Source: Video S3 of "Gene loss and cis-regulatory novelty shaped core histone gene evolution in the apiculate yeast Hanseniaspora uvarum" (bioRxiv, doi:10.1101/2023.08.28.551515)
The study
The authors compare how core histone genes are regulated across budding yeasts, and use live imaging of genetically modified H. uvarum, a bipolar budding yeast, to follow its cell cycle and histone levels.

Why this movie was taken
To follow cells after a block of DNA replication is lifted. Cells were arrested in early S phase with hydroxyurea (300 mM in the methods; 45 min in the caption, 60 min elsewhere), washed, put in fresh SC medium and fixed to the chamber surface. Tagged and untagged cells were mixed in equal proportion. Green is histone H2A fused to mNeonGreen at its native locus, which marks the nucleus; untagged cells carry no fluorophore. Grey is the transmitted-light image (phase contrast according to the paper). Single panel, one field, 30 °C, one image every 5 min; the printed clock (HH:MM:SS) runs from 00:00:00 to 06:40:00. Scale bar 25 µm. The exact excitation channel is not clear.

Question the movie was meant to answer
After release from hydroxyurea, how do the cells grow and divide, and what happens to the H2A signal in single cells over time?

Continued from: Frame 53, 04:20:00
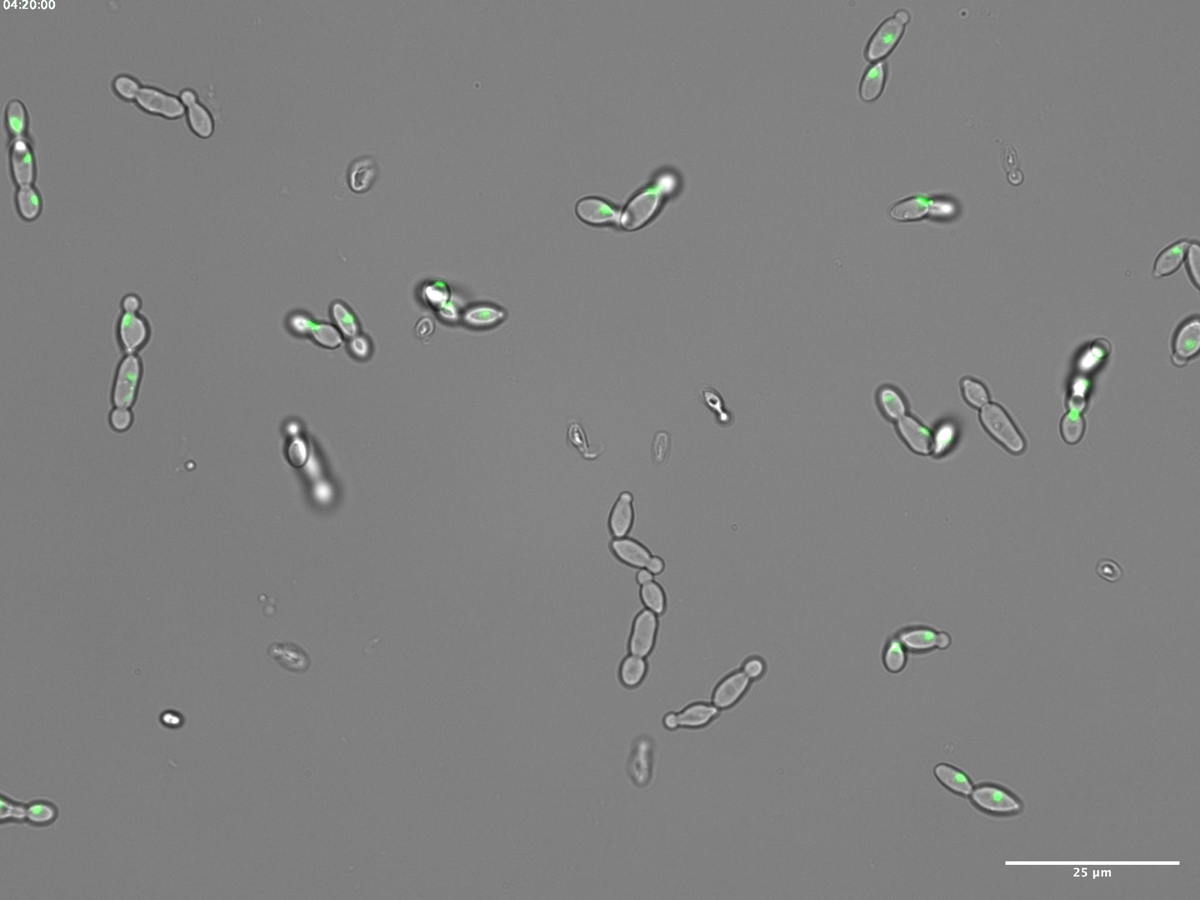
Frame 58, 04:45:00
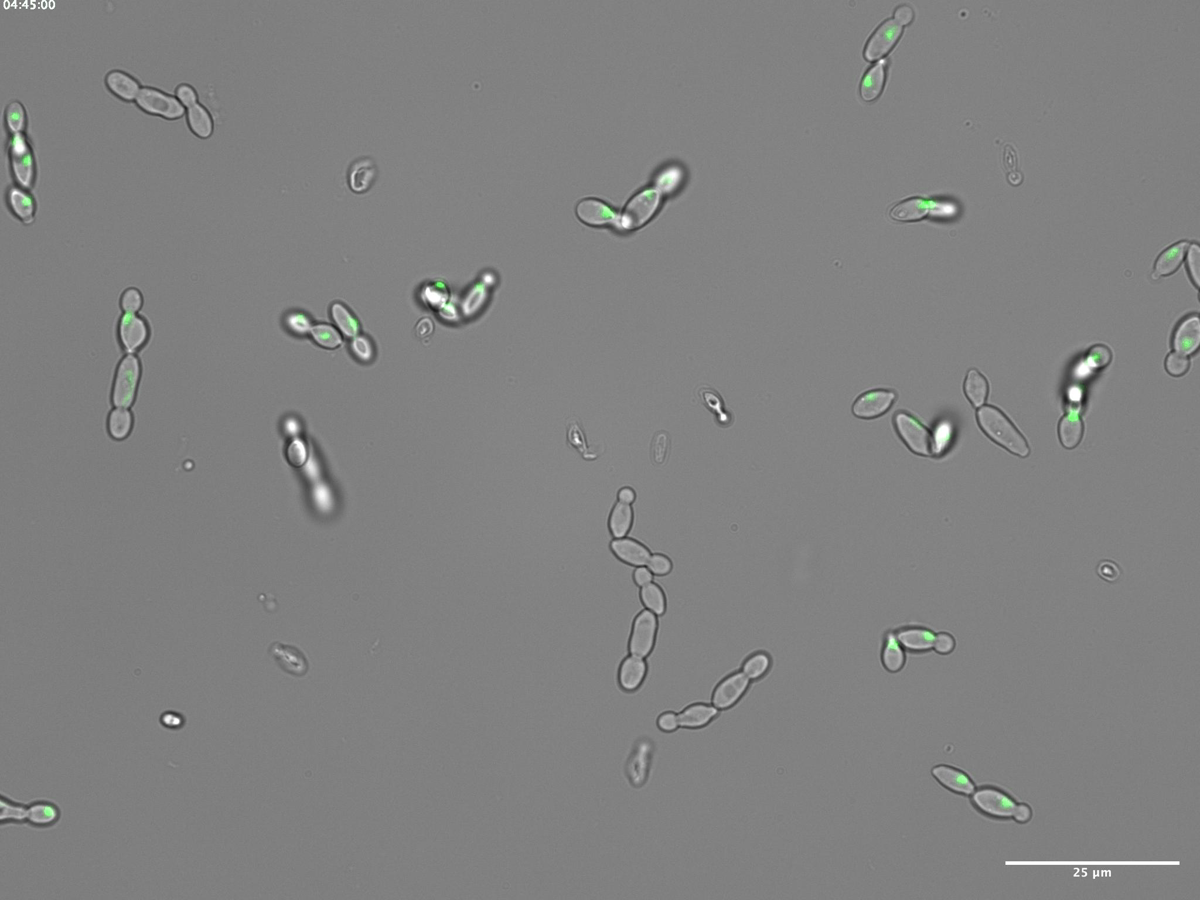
Second-cycle cells are now carrying division through to separation. In the large tagged cell whose nucleus split by 04:05, the daughter breaks from its mother at 04:40 and has rotated clear by 04:45, each keeping one H2A mass. That is about 35 minutes from nuclear split to abrupt release, probably when septum digestion leaves too little wall to hold them. Unlike many first-cycle pairs, these cells do not stay hinged.

More nuclei divide. In one of the separated sisters, H2A held at the neck draws out at about 04:40 and forms compact masses in bud and mother by 04:45. The other sister's nucleus is still one mass but is drawn out toward its own neck, so it is close behind. Other pairs are less even. At the left edge, the original mother of the early pair splits its nucleus by about 04:35, some 40 minutes after its former bud did. In the tagged pair that hinged at 03:35, chromatin lies on both sides of the former bud's new neck by 04:45, while the mother's nucleus is single. The larger former bud seems to lead, perhaps because it grew so much during the arrest.

Other tagged pairs start buds at outer poles, and untagged buds enlarge. One chain nucleus still waits at its neck. H2A shows no general rise.

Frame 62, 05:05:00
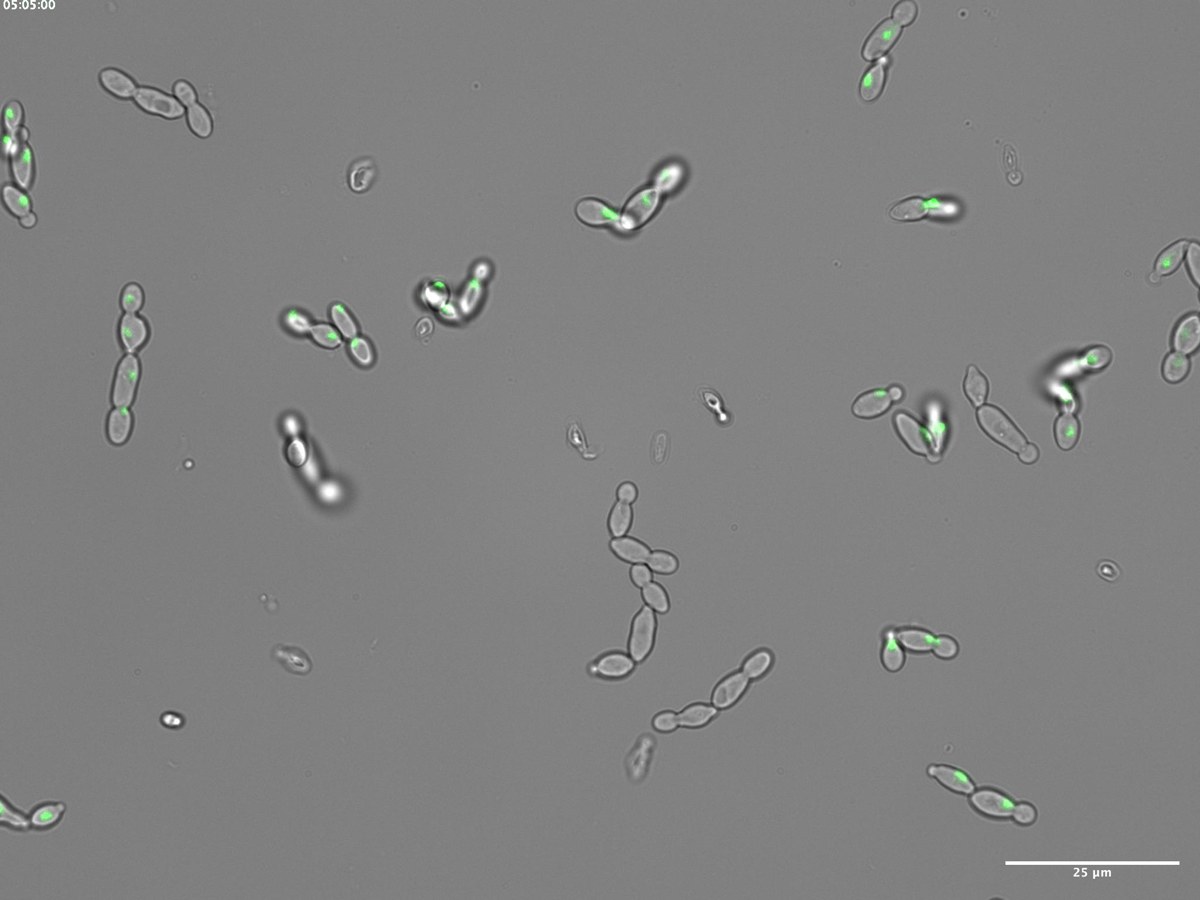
The second round of nuclear division is now spreading. In the large mother's pair, both partners divide almost together: H2A lies in one mother and its bud by 05:00 and in the other by 05:05. The second of the separated sisters also splits by 04:50–04:55, within about 10 minutes of the first. Some sisters therefore stay nearly in step, while in other pairs the former bud runs well ahead of its mother. A tagged cell at the field edge also splits its nucleus into mother and bud by about 05:00.

The slowest nuclei are still on their first round. In the chain that began as a binucleate pair, the long-waiting neck nucleus divides for the first time since release: H2A straddles the neck at 04:55, then the masses draw apart, consistent with spindle elongation. Recovery times thus differ by more than three hours between cells.

The freshly released daughter shows a bud by 04:50, about 10 minutes after detaching, so it had probably committed to the new cycle before separating. An untagged chain partner hinges by 04:55 and starts a bud by 05:05, and a tagged pair at the edge also pivots.

Elsewhere, a nucleus still tapers into its neck undivided. H2A shows no general rise, and several newly divided nuclei look faint, as expected when chromatin is halved.

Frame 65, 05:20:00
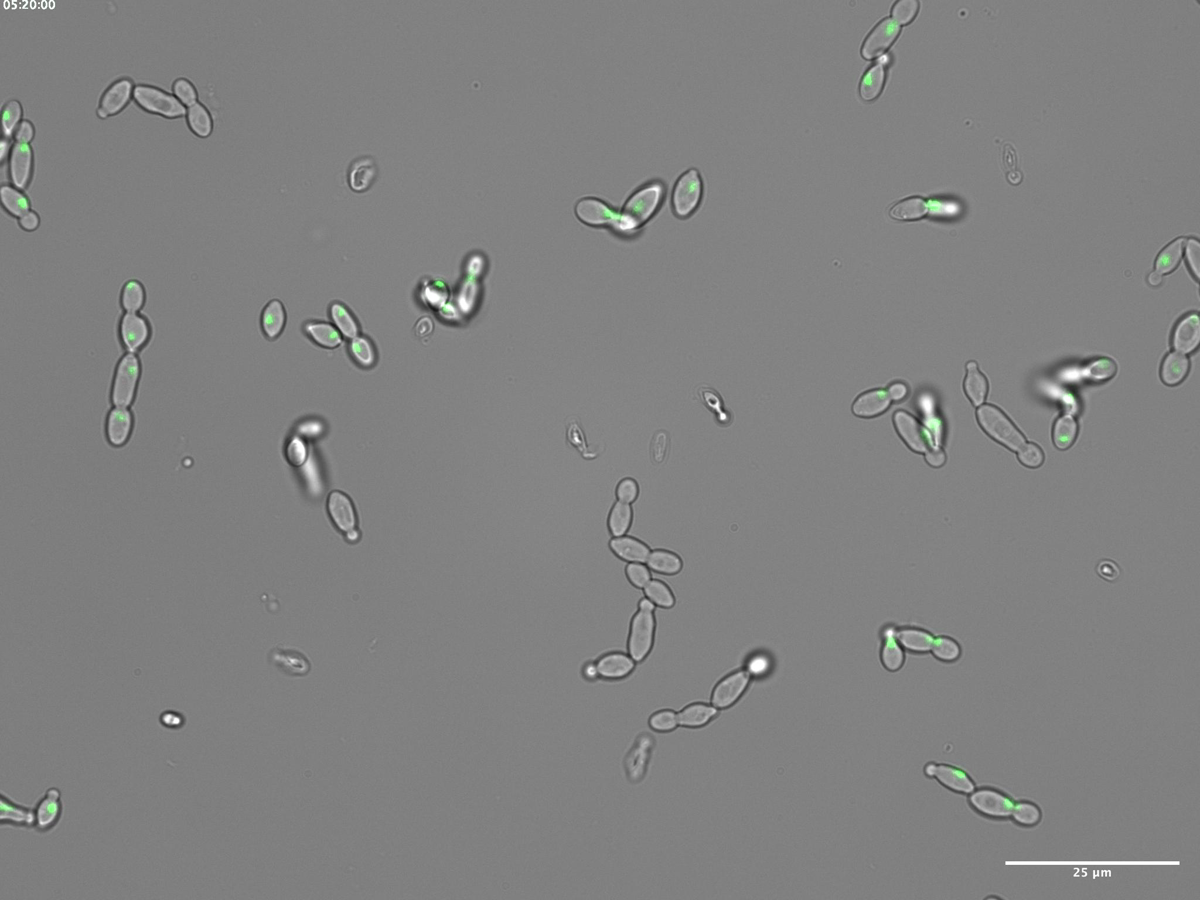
Mother–daughter separation now dominates, as both tagged and untagged cells finish dividing and release daughters. One out-of-plane untagged cell drops free by 05:10 and already carries a tiny bud at its far pole, which enlarges by 05:20. This again suggests commitment to the next cycle before release. Two tagged daughters come off by 05:20, each with one compact H2A mass: one swings on its mother at 05:15 and then detaches, while the other goes within a frame. Neither has an obvious bud yet, so separation and budding are only loosely coupled. Another untagged end cell tips out of plane by 05:20, probably as its septum gives way.

An untagged partner that hinges at 05:10 soon buds at its outer pole, and a chain cell buds beside its old junction. Several second-cycle nuclei press into their necks, one stretched thin through it, without a clear split. H2A still shows no general rise; the released daughters keep distinct nuclear signal.

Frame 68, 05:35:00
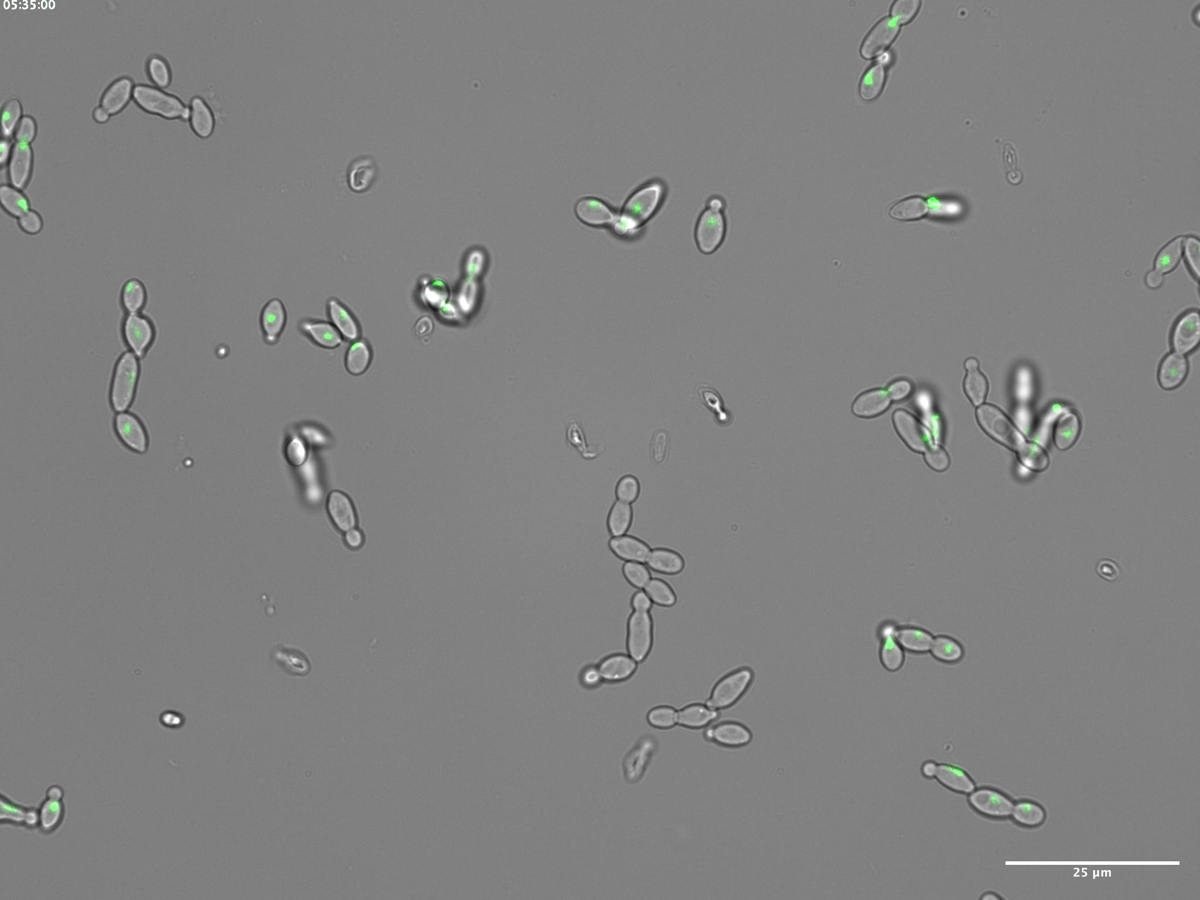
Second-cycle cells are passing through anaphase while newly released daughters start budding. In two tagged attached groups, H2A stays pressed at the neck through 05:25, then lies in both mother and bud by 05:30, as compact masses by 05:35. Each split takes about one frame after a longer wait, consistent with an abrupt loss of sister cohesion. Another tagged cell has chromatin extending through its neck at 05:35, which could be early anaphase or a nucleus still being pulled.

The two daughters freed by 05:20 without obvious buds now have them, one by 05:25 and the other by 05:30. Their G1 after release is therefore short, even when budding was not visible beforehand. An untagged daughter also comes off by 05:35, and the tipped untagged end cell turns freely and carries a small bud, so separation and rebudding do not need the tag.

One end cell of a tagged group of four hinges by 05:35. H2A shows no general rise; divided nuclei keep modest, distinct signals.

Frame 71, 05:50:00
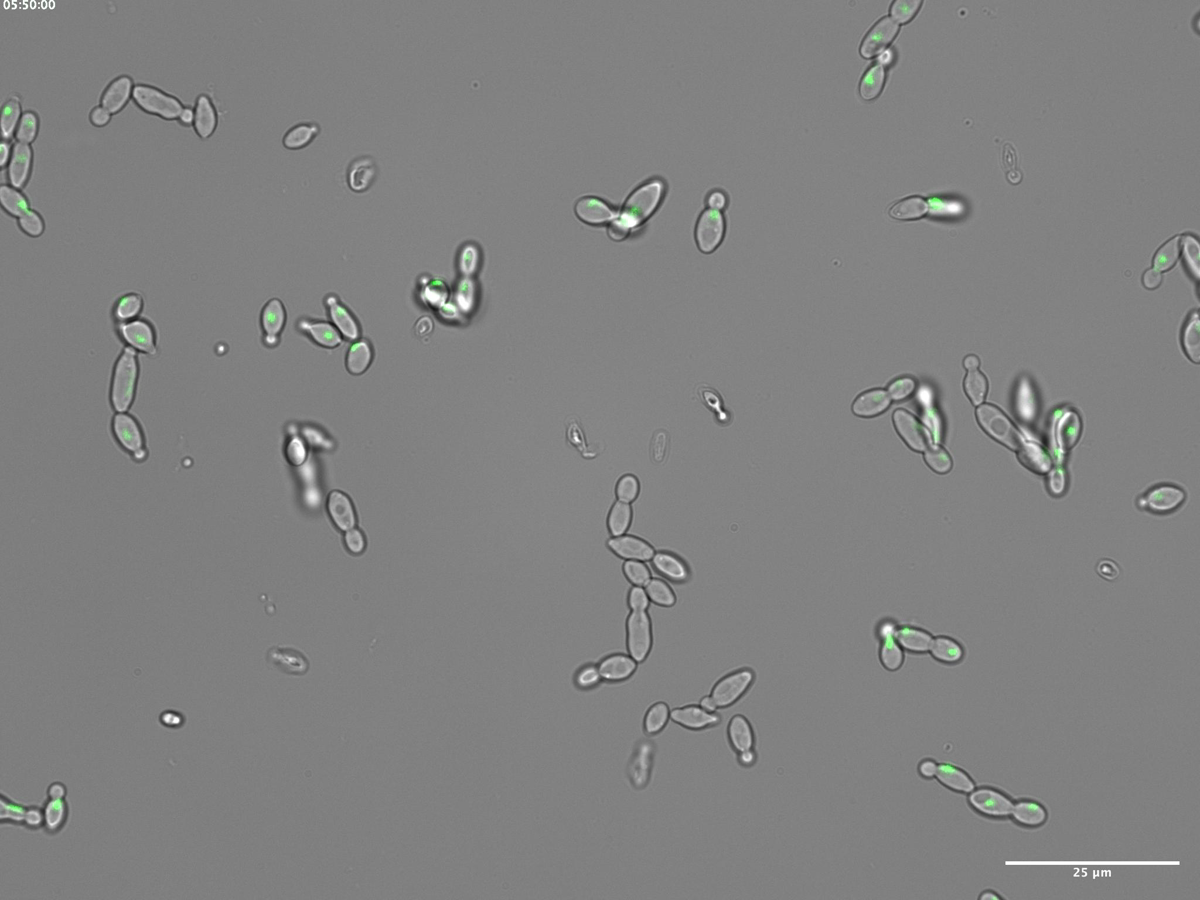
Second-cycle mitosis and cell separation are now running side by side. At least four tagged cells split their nuclei: H2A pressed at the neck at 05:35 lies in both mother and bud by 05:45–05:50, including in two neighbouring budded cells that had held it there at 05:40. One more, in a tagged cell that swung into view, has H2A stretched toward its neck at 05:40 and on both sides by 05:50, probably early anaphase.

A tagged daughter at the field edge breaks away by 05:40 with one H2A mass and has a small bud by 05:50, so its G1 after release was short or already nearly over. The untagged daughter freed earlier also shows a small polar knob, probably a bud. Tagged and untagged partners hinge as well, and one untagged cell that pivots by 05:40 already carries a bud at its outer pole.

H2A shows no general rise; after the splits, each sister nucleus looks fainter than the undivided mass, consistent with partitioning.

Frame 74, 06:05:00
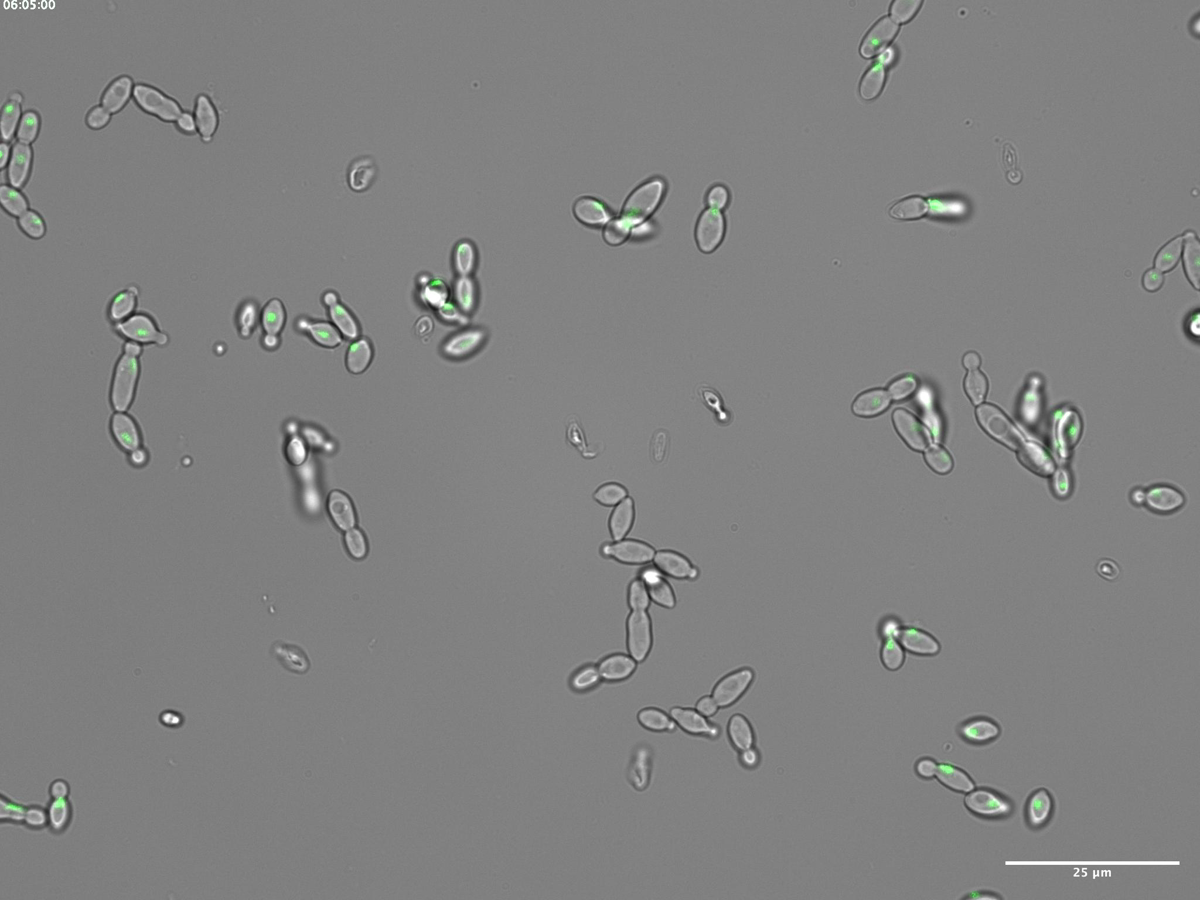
Separation and rebudding lead this interval, with the second mitosis continuing in slower cells. Two tagged pairs part: one daughter pivots on its mother by 06:00 and has gone from it by 06:05, and in the other pair release and rotation fit within one frame. The freed cell nearby is probably the first daughter, carried off by fluid once its septum gave way. Each released cell keeps one H2A mass.

An untagged chain's end cell hinges by 06:00, while two inner cells show new polar buds. Several tagged partners also bud while still attached.

At the left edge, H2A at a neck resolves into masses in mother and bud. Another cell near the right edge, with H2A only in the mother at 05:50, has a mass in each half by 06:00. Other nuclei move to new necks undivided, one beside an old junction, so the nucleus follows the bud site. H2A shows no general rise.

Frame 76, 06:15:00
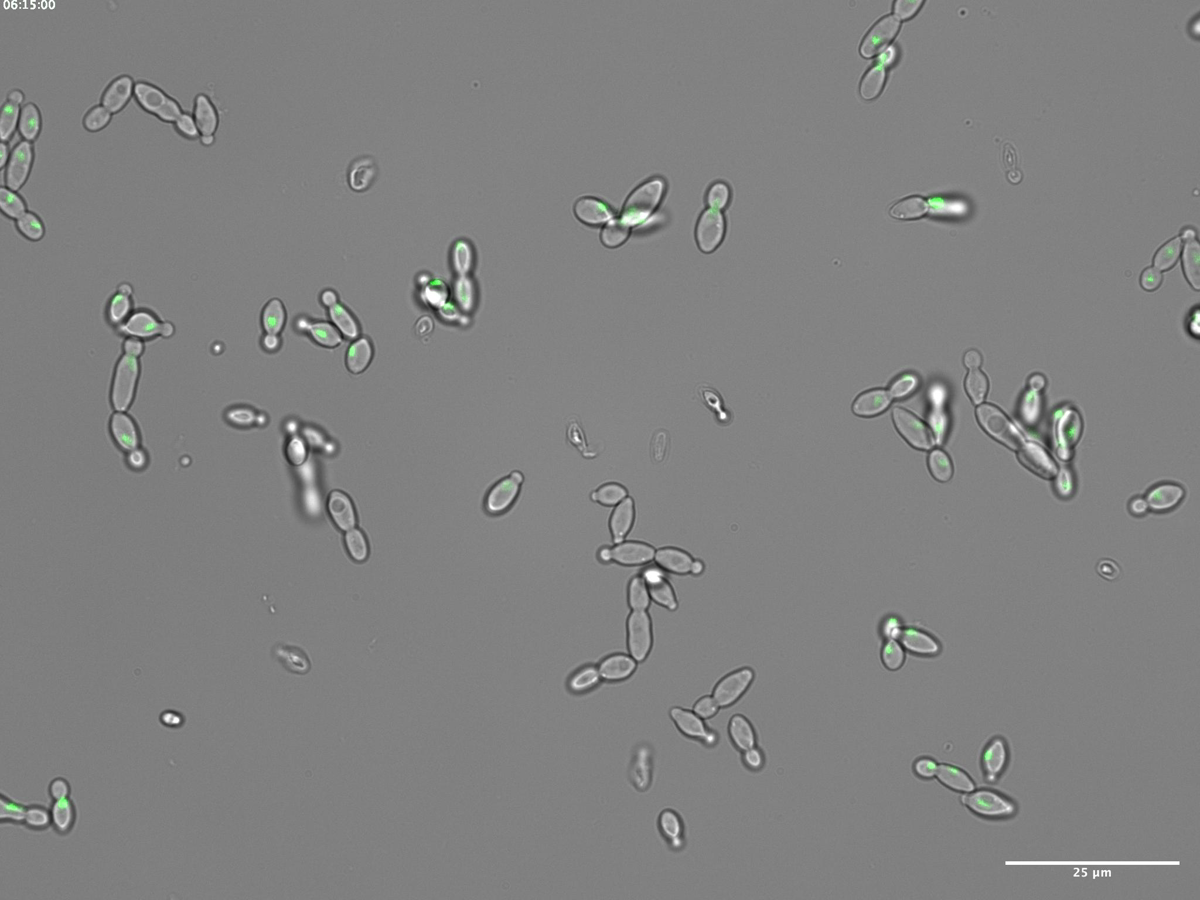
Cells released from their mothers are entering a new cycle almost at once. An untagged end cell, already budded at its old junction, hinges by 06:10 and has apparently drifted off by 06:15, again showing commitment to budding before release. The freed tagged cell beside the lower-right pair had no obvious bud at 06:05 but has a small polar one by 06:15. Another tagged cell drifts away from its cluster and shows a bud by then. Fluid motion probably carries these cells once the septum gives way.

In that lower-right pair, the already budded partner divides its nucleus: H2A stretches toward the neck at 06:10 and lies on both sides of it by 06:15, consistent with anaphase. Its attached partner's nucleus moves from the outer pole back toward mid-cell, so it is still mobile and undivided. A tagged mother–daughter pair on the right also hinges, and an untagged chain's end cell starts a polar bud.

H2A shows no general rise.

